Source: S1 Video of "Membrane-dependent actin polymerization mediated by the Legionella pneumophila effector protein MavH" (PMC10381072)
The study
The authors examine MavH, a protein that Legionella delivers into host cells and that was previously reported to bind the lipid PI(3)P. They test how it affects actin, in cells and with purified components.

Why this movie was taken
It is a cell-free TIRF microscopy assay with purified components. Liposomes containing PI(3)P (50 µM lipid, DiD-labeled, yellow) were left to attach to the glass for 5 min. Imaging was then started, and a mixture of 1.5 µM actin (20% Alexa Fluor 488-labeled, cyan) and 250 nM MavH was flowed in at 0 s without pausing imaging. Three panels show the same field: left, merge; middle, actin; right, liposomes, labeled LS(+PI(3)P). The middle panel has no label in the first frame. A printed clock runs from -100 s to 1500 s over 161 frames, about 10 s apart if evenly spaced. Scale bar 5 µm. A companion movie uses liposomes without PI(3)P.

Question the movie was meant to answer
After actin and MavH are added, what happens to the actin and to the liposomes, where and when, and are any changes in the two related?

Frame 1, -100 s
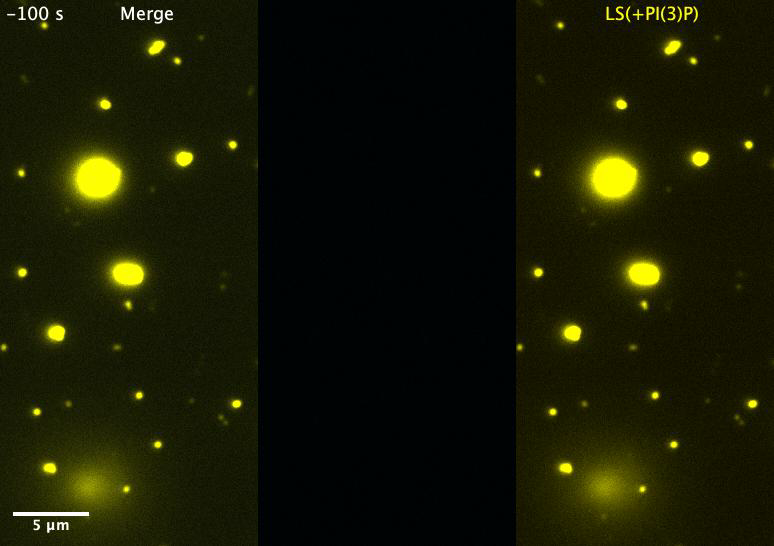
The system is a stripped-down host membrane waiting for actin. The liposomes stand in for organelles such as early endosomes, whose cytosolic face carries PI(3)P, the lipid MavH was reported to bind. In cells, actin assembly on such membranes is controlled by nucleators, which overcome the unfavourable first step of bringing a few monomers together, and by proteins that cap or elongate filament ends. None of those host factors is listed here, so actin will have only MavH and the membrane to respond to. At 1.5 µM, actin alone is known to nucleate slowly and then elongate, so filaments by themselves would not prove that MavH nucleates them. Where and when they form, and whether the membranes change with them, will be more telling.

At 100 s before addition, the liposomes have settled on the glass as a mixed population, from diffraction-limited spots to bodies roughly 3 µm across, though saturated DiD signal probably exaggerates the largest. Some are oval or doublet-like, perhaps clustered vesicles. One diffuse patch is probably a large liposome sitting mostly above the thin TIRF layer. The actin channel is empty, as expected before addition, so DiD does not detectably bleed into it, and any later signal there can be attributed to added actin.

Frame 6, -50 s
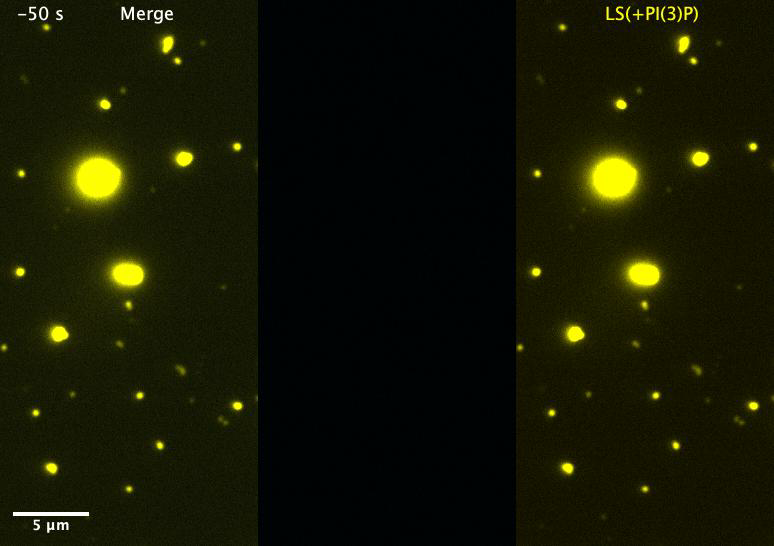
The membranes are at rest but not rigidly fixed, and this Brownian motion is the baseline for judging any later effect of actin. The large round liposome and the oval one below it hold their position and shape, so they are probably stuck over a broad contact. The elongated body near the top turns one way and another and shifts by under 1 µm while staying in one piece, which suggests a vesicle pair or cluster loosely held to the glass. Several small liposomes also shift slightly, and faint ones come and go, probably vesicles diffusing in and out of the thin TIRF layer.

The diffuse patch drifts and fades out by about -60 s, which supports the earlier reading of a large, unattached liposome above the surface; it left rather than burst, as far as one can tell. The actin channel remains empty. Turning, small shifts and disappearance of loose vesicles therefore need neither actin nor MavH, whereas deformation or movement of the firmly held liposomes would be more telling.

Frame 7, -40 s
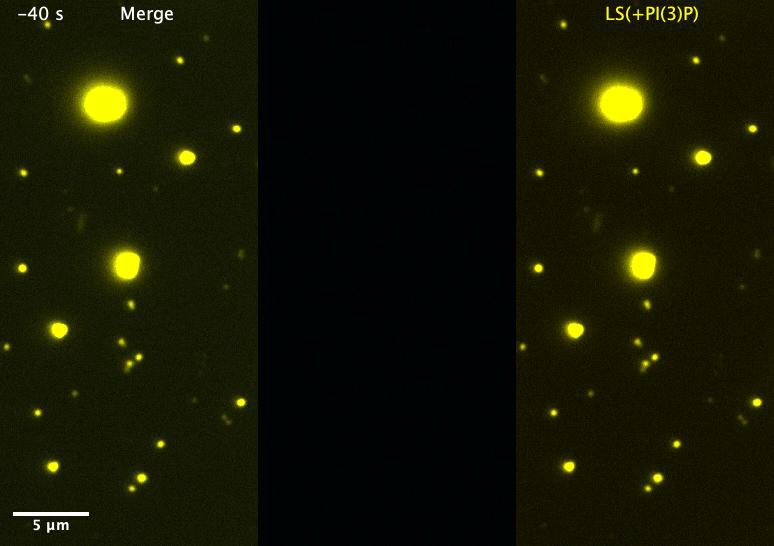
The liposomes have been disturbed before any actin is detectable, most likely by fluid moving in the chamber, perhaps as it was handled ahead of the addition. The large round liposome has apparently jumped about 5 µm to where a small liposome sat. With 10 s between frames, a similar-sized replacement cannot be excluded. The oval liposome shifts about 0.6 µm the same way and now looks rounder, probably by turning or settling differently on the glass, and a small liposome near the field's edge moves about 1 µm in that direction. This shared direction suggests flow more than Brownian motion. The elongated body has left, several small liposomes have newly landed, and many others barely move, so attachment strength varies widely.

This corrects my earlier reading that the large and oval liposomes were firmly held. Since the actin channel is still empty, abrupt displacement or reshaping alone cannot be credited to actin later; it would need to coincide with actin on that membrane.

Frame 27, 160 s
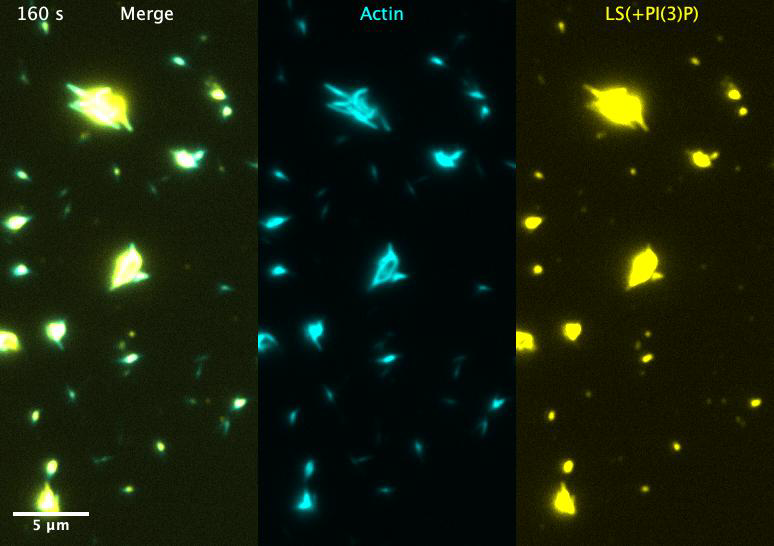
Actin is assembling on the PI(3)P liposomes and then reshaping them. It first marks their membranes at about 0 to 10 s and outlines the oval by 20 to 30 s, while they are still rounded. The actin then brightens and resolves into straight bundles, and the outlines become angular: the large liposome grows its first spike from about 70 s, and the oval is pointed at both ends by about 120 s. A liposome that lands rounded at 20 s is triangular by about 80 s, so its new shape owes nothing to the earlier disturbance. DiD follows the actin into the spikes, so membrane is being drawn or pushed out along the bundles.

Actin preceding deformation, and matching it in place, suggests stiff growing bundles strain the soft bilayer. The oval's side spike starts at a small liposome that had attached before addition, so that projection is partly inherited.

About nine in ten early actin spots, including faint streaks, sit on DiD signal. Over the same period in the companion movie without PI(3)P, only a few scattered streaks appear on the glass, and the liposomes carry no more actin than chance and stay rounded. PI(3)P therefore directs actin to these membranes, most likely by recruiting MavH, although capture of filaments nucleated elsewhere is not excluded.

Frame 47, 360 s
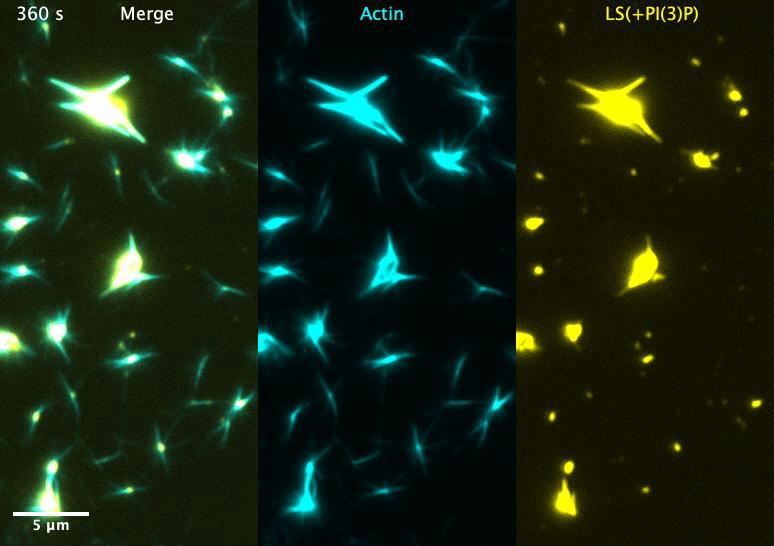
Existing actin bundles are now mostly lengthening, and whether membrane follows them depends on the liposome. The large liposome becomes a four-armed star as its spikes lengthen by about 0.5 to 1.2 µm, with DiD nearly to their tips while its body narrows by about 0.2 µm. Membrane is therefore probably being redistributed from the body into sleeves around the bundles. The oval's pointed ends also lengthen, by about 0.5 µm, but actin outruns DiD at its side spike.

Smaller liposomes sprout bare actin spikes, with fine radial filaments clearest after about 290 s, yet their DiD outlines barely change. They probably have too little spare membrane, or too high a curvature, to be drawn out. Actin growth thus does not guarantee deformation.

Membrane-clad and bare tips alike advance at only about 3 to 6 nm/s. Reported rate constants predict roughly 40 nm/s for free barbed ends in 1.5 µM actin, but only about 3 nm/s for free pointed ends [PMC4375888]. Membrane load alone therefore cannot explain the slowness, and filaments are also slow to lengthen in the companion movie without PI(3)P. Total actin is still rising almost linearly, so monomer depletion is unlikely to dominate yet. MavH hindering barbed ends, or growth at pointed ends, could contribute.

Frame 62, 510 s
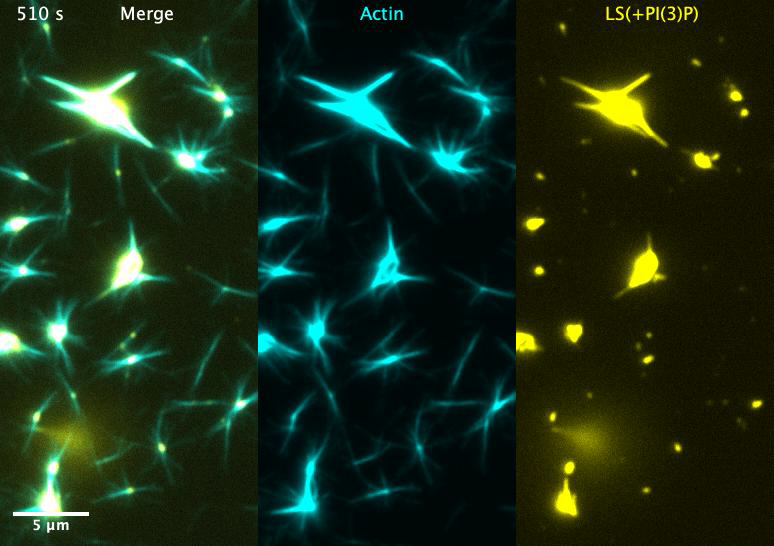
Actin is still elongating, but the membrane is reshaping more slowly. The star's DiD-filled arms extend by only about 0.3 to 0.5 µm, or 2 to 3.5 nm/s, and the oval's two tips by about 0.2 to 0.3 µm, so the remaining spare membrane, or rising tension, may be limiting them. Bare filaments and bundles mostly gain about 0.5 to 1 µm per end, or 3 to 7 nm/s, and a few reach about 10 nm/s, perhaps helped by swinging down onto the glass. Bare actin has thus kept its earlier pace while membrane-clad arms have slowed, so membrane load now probably contributes, although growth remains slow even without it.

Small liposomes become fuller asters as more filaments radiate from them, while their DiD outlines stay compact. Some filaments now reach neighbouring bundles, starting a loose network, but the liposomes are not visibly pulled together, as expected with no motor added.

By 510 s a diffuse DiD patch with a pointed extension appears, probably a liposome above the surface coming close. Only a faint new actin streak lies at the extension's outer end, so its shape cannot yet be credited to filaments.

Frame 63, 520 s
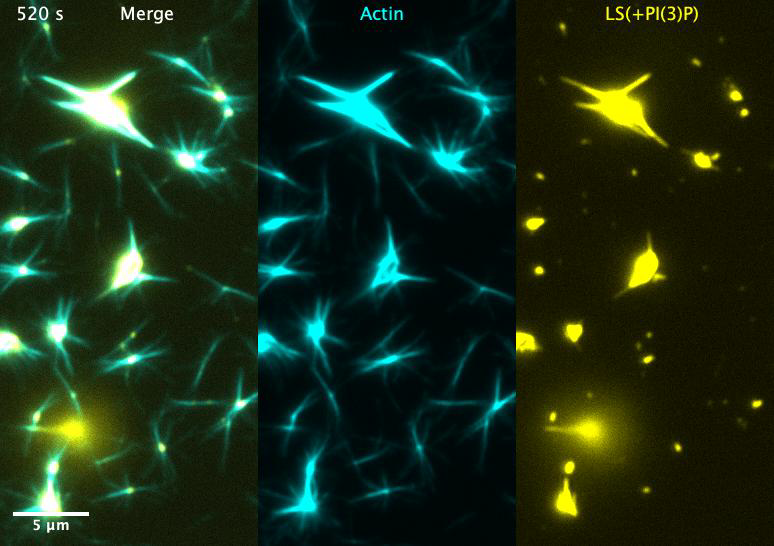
A PI(3)P liposome is coming down from solution and already carries a spike, so its reshaping probably did not begin on this patch of glass. Its DiD patch brightens sharply within 10 s, too fast for growth but expected as membrane enters the TIRF layer. Its pointed extension sharpens and swings slightly, and the faint streak at its outer end has strengthened into an actin line about 2 µm long, beside a small actin-bearing liposome. An actin bundle therefore probably supports the extension, although a membrane tether caught on the neighbouring actin remains possible.

The body shows little actin, but it is probably still mostly above the glass, so actin there may be missed.

The star, the oval and the established asters barely change, which fits their slow elongation. The newcomer's sudden appearance therefore reflects arrival rather than a new burst of assembly.

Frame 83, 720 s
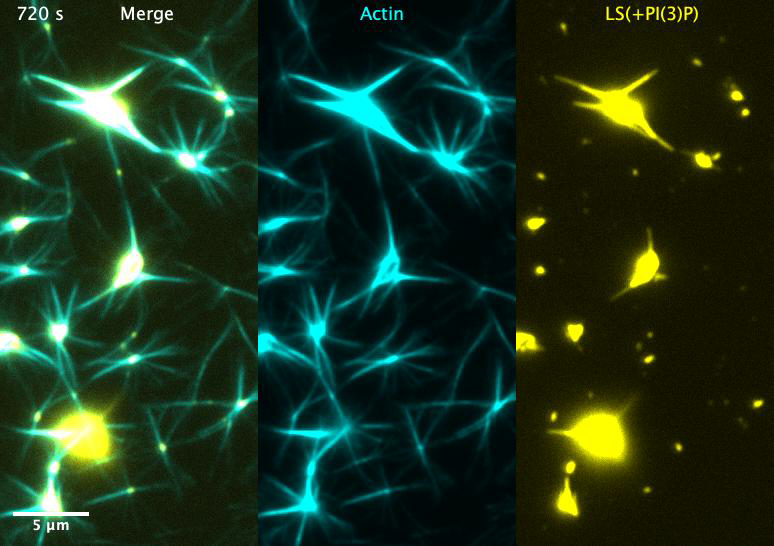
The newly arrived PI(3)P liposome settles onto the glass and takes on an angular shape. Its DiD and the actin along its first spike brighten together in steps, most sharply at 590 to 600 s, as expected when the body drops into the TIRF layer with a bundle already attached. Actin also becomes visible under the body: the first bundle and another rising from the small liposome below converge there on one focus with fine filaments radiating from it, though the far half of the body stays dim. Much of the earlier lack of actin was therefore poor visibility. From about 600 s a second membrane spike emerges, but it carries hardly any actin signal of its own. Its bundle may lie above the TIRF layer, or the membrane may be stretched between contacts.

On the star, actin now outruns membrane: the left arm gains about 0.7 µm of actin but only about 0.2 µm of DiD, consistent with limited spare membrane or rising tension. Bundles bridge the star to the oval and to a neighbouring aster, yet these liposomes hold their positions. The network therefore connects membranes without visibly contracting.

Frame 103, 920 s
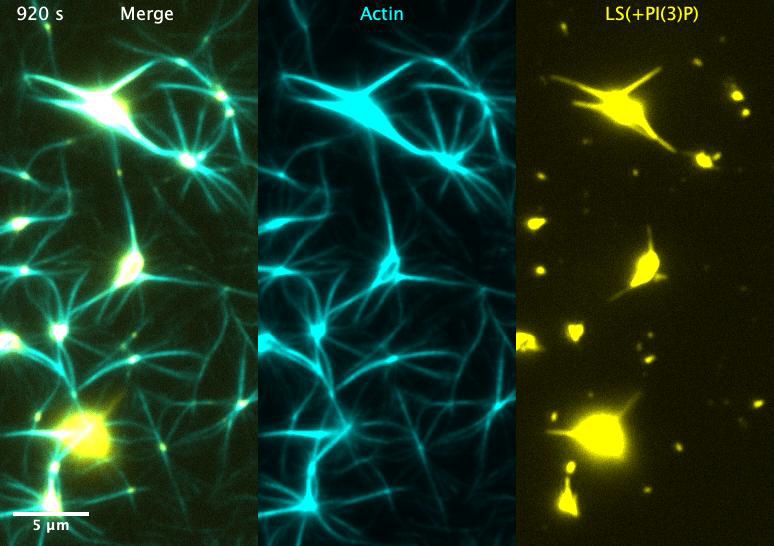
Actin keeps elongating and knits the asters into a network, while the star and oval have nearly stopped reshaping. The oval's actin side spike gains roughly 1 µm, about 5 nm/s, and meets a neighbouring bundle, yet its DiD outline barely changes. The star's membrane arms gain at most about 0.3 µm. Bare bundles therefore advance at close to their earlier rate, so a shortage of monomer at the tips does not readily explain the membrane's near-stall. Limited spare membrane or rising tension fits better. Total actin signal nevertheless rises only about 60% as fast as in the previous interval, so the monomer pool is probably starting to run down. Actin was added outside the liposomes, so membrane probably spreads along bundles by adhesion, possibly through MavH, rather than being carried at every growing tip.

The newcomer's second membrane spike becomes sharper and about 0.3 to 0.4 µm longer, still with little actin on it, so part of this may be the spike settling toward the glass.

Filaments from adjacent asters meet, curve and run together, as at the star's upper arm. At 920 s a bright bundle appears within one 10 s step beside the upper asters, too fast for growth, so the network also recruits bundles from solution. The liposomes still hold their positions, so joining does not visibly contract the network.

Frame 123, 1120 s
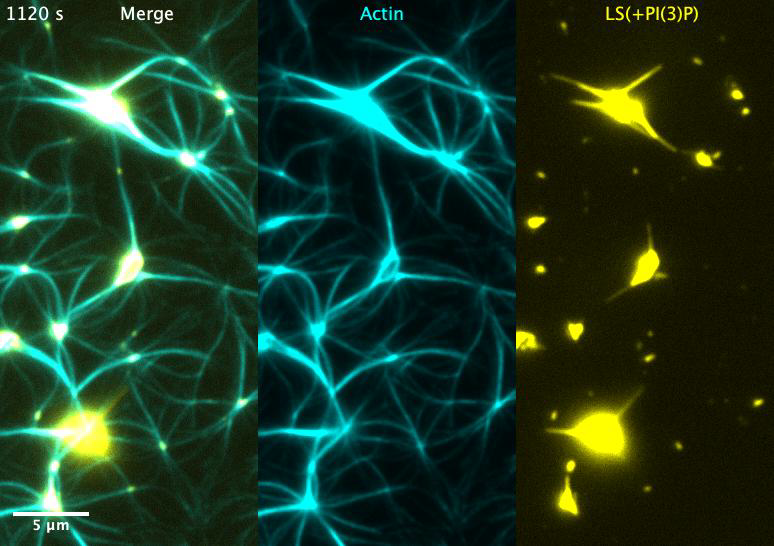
Actin is now maturing from separate asters into a joined network, by elongation, side-by-side bundling and capture of bundles from above, while the PI(3)P membranes largely hold the shapes they already have. Filaments radiating from the small liposome beside the star's lower arm lengthen by at least 1 µm and gather into clearer bundles. Below the oval, strands linking neighbouring asters merge into a thicker bundle. On the lowest aster a bright bundle appears within a single 10 s step at about 1010 s and stays, so it probably swung down or landed ready-made rather than growing there. Many longer filaments now follow arcs between asters, probably because they bend as they grow against neighbours or zip together along their sides.

The star and oval barely change in DiD outline, and the newcomer's second spike gains about 0.3 µm. Continued actin growth without matching membrane extension again points to limited spare membrane or rising tension. The liposomes still keep their positions, so bundling draws filaments together locally without visibly pulling the membranes together. MavH cross-linking filaments is one possible cause, but crowding could do the same.

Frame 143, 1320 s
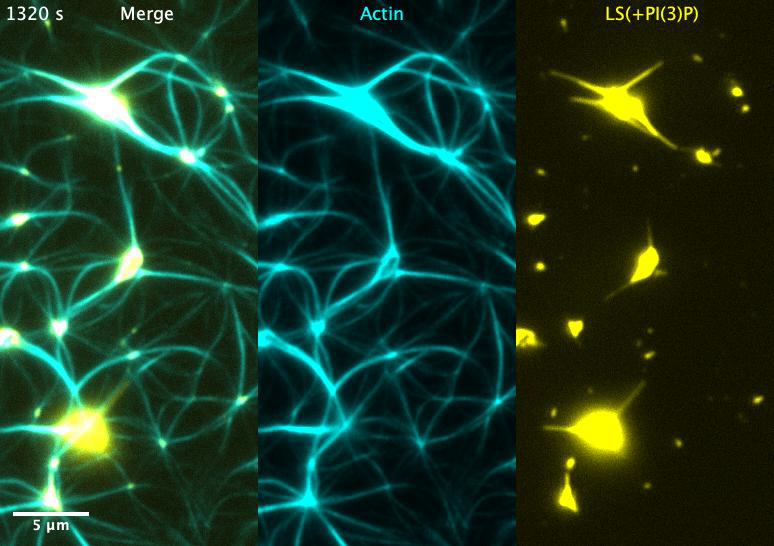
The actin network is now consolidating more than it is expanding: filaments continue to zip together along their sides, while the PI(3)P membranes change little. Beyond the small liposome at the star's lower arm, separate strands draw closer and merge into fewer, brighter bundles. The arc from the aster to the left of the oval lengthens by roughly 1 µm over 200 s, so some polymerization continues, but total actin signal rises only about half as fast as in the previous interval, which suggests the monomer pool is running down.

The star and oval essentially keep their DiD shapes, and the newcomer's first spike is almost static. Its second spike still gains about 0.3 µm, the same as in each of the previous two intervals, and an actin bundle now becomes visible along it. That liposome therefore has not clearly reached its limit. Actin growing or zipping along the spike may be helping to draw it out, unless the spike and its bundle are simply settling into view together. The whole field shifts together by about 0.2 µm, which is stage drift, and the liposomes keep their spacing, so bundling still produces no visible contraction. The membrane shapes persist as the network thickens, suggesting the bundles hold them open like a scaffold, although this movie does not test whether removing actin would let them relax.

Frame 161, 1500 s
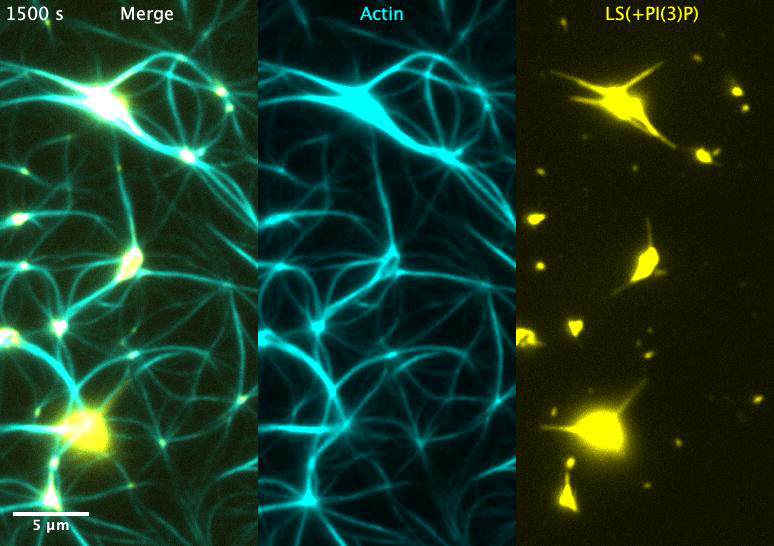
The system has come close to a steady arrangement: actin still bundles locally, while the PI(3)P membranes stay held in their deformed shapes. Near the small aster beyond the newcomer, a separate actin streak lengthens and appears to join the neighbouring arc, and bundles near the field's right edge brighten, so zippering and perhaps slow polymerization continue. The bundle along the newcomer's second spike also strengthens, so this membrane projection now clearly lies on actin. The star keeps its DiD arms, and the newcomer's spikes gain only about 0.1 to 0.2 µm. The oval's two spikes keep their length. The lower one only looks shorter because its DiD has dimmed, as it has on isolated liposomes, probably through bleaching. The liposomes still keep their spacing.

Across the movie, actin appeared on the liposomes first, then membrane followed its bundles until deformation slowed while actin kept growing. That order supports actin-driven reshaping. In the companion movie without PI(3)P, filaments fill the glass without favouring the liposomes, which stay smooth, so PI(3)P is needed to place actin on the membrane and probably to deform it. MavH recruited by PI(3)P is the likely link, but showing that MavH is required still needs an actin-only control.

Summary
Actin assembles on membranes carrying PI(3)P, and the growing bundles reshape those with membrane to spare. Before addition (-100 to 0 s), the liposomes are rounded, although some shift, leave or land. Actin marks them from about 0 to 10 s and outlines many still-rounded ones by 30 s. It then forms straight bundles: the large liposome spikes from about 70 s and the oval is pointed by about 120 s, with DiD following the actin. By 360 s the large liposome is a four-armed star, while small liposomes become actin asters with compact membranes. A spiked liposome arrives from solution at about 500 to 520 s and settles by 600 s. From about 400 s actin increasingly outruns membrane, and neighbouring asters join. By 1500 s a bundled network, partly fed by bundles arriving from above, links liposomes held in deformed shapes, without visible contraction. Total actin gain has by then fallen about tenfold, suggesting the monomer pool is nearly spent. MavH recruited by PI(3)P probably localizes nucleation or captures filaments, and membrane probably spreads along bundles by adhesion or is pushed by their growth. MavH itself is not visible.

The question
The movie clearly shows where and when: actin appears on liposomes by 10 s, and deformation follows from about 70 s at sites matching bundles. One liposome that lands rounded at 20 s is triangular by 80 s. The 160 and 360 s frames show DiD extending along actin; 920 and 1500 s show actin growing on after membrane extension nearly stops on the star and oval. Actin and deformation are therefore closely related, and the order supports actin as the driver. Earlier displacement at -40 s shows that movement alone needs no actin. In the PI(3)P-free companion, actin still polymerizes, first as scattered streaks on the glass at about 90 s, but it does not favour the liposomes and none grows spikes. PI(3)P therefore directs actin to the membrane, although that field holds fewer and mostly smaller liposomes. Neither movie shows that MavH is required. That needs an actin-only control and, for causality, blocked polymerization.

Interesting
1. Deformation depends on the liposome. The star's arms and the oval's tips lengthen and then nearly stall, the late arrival's second spike keeps creeping out at about 1 nm/s and only later shows actin along it, and small liposomes bear mostly bare filaments. Spare membrane and tension could set the limit. The pattern is clear, the cause moderately likely. Test: vary liposome size and osmotic tension.

2. Visible bundles lengthen mostly at about 3 to 7 nm/s, against roughly 40 nm/s expected for free barbed ends in 1.5 µM actin and about 3 nm/s for free pointed ends [PMC4375888]. Filaments in the PI(3)P-free companion also lengthen slowly, so membrane load is not the main reason. MavH might hinder barbed ends, or exposed pointed ends might be growing. I am fairly confident of the slowness, but not its cause, since bundle tips are not single ends. Test: single-filament TIRF with and without MavH, and with monomer replenishment.

3. Filaments from neighbouring asters zip into bundles without added motors or visible contraction. MavH might cross-link them, but any crowding agent could too. Bundling is likely; MavH's role is a guess. Test: mix preformed filaments with MavH, with and without crowding agents, using low-speed sedimentation and TIRF.

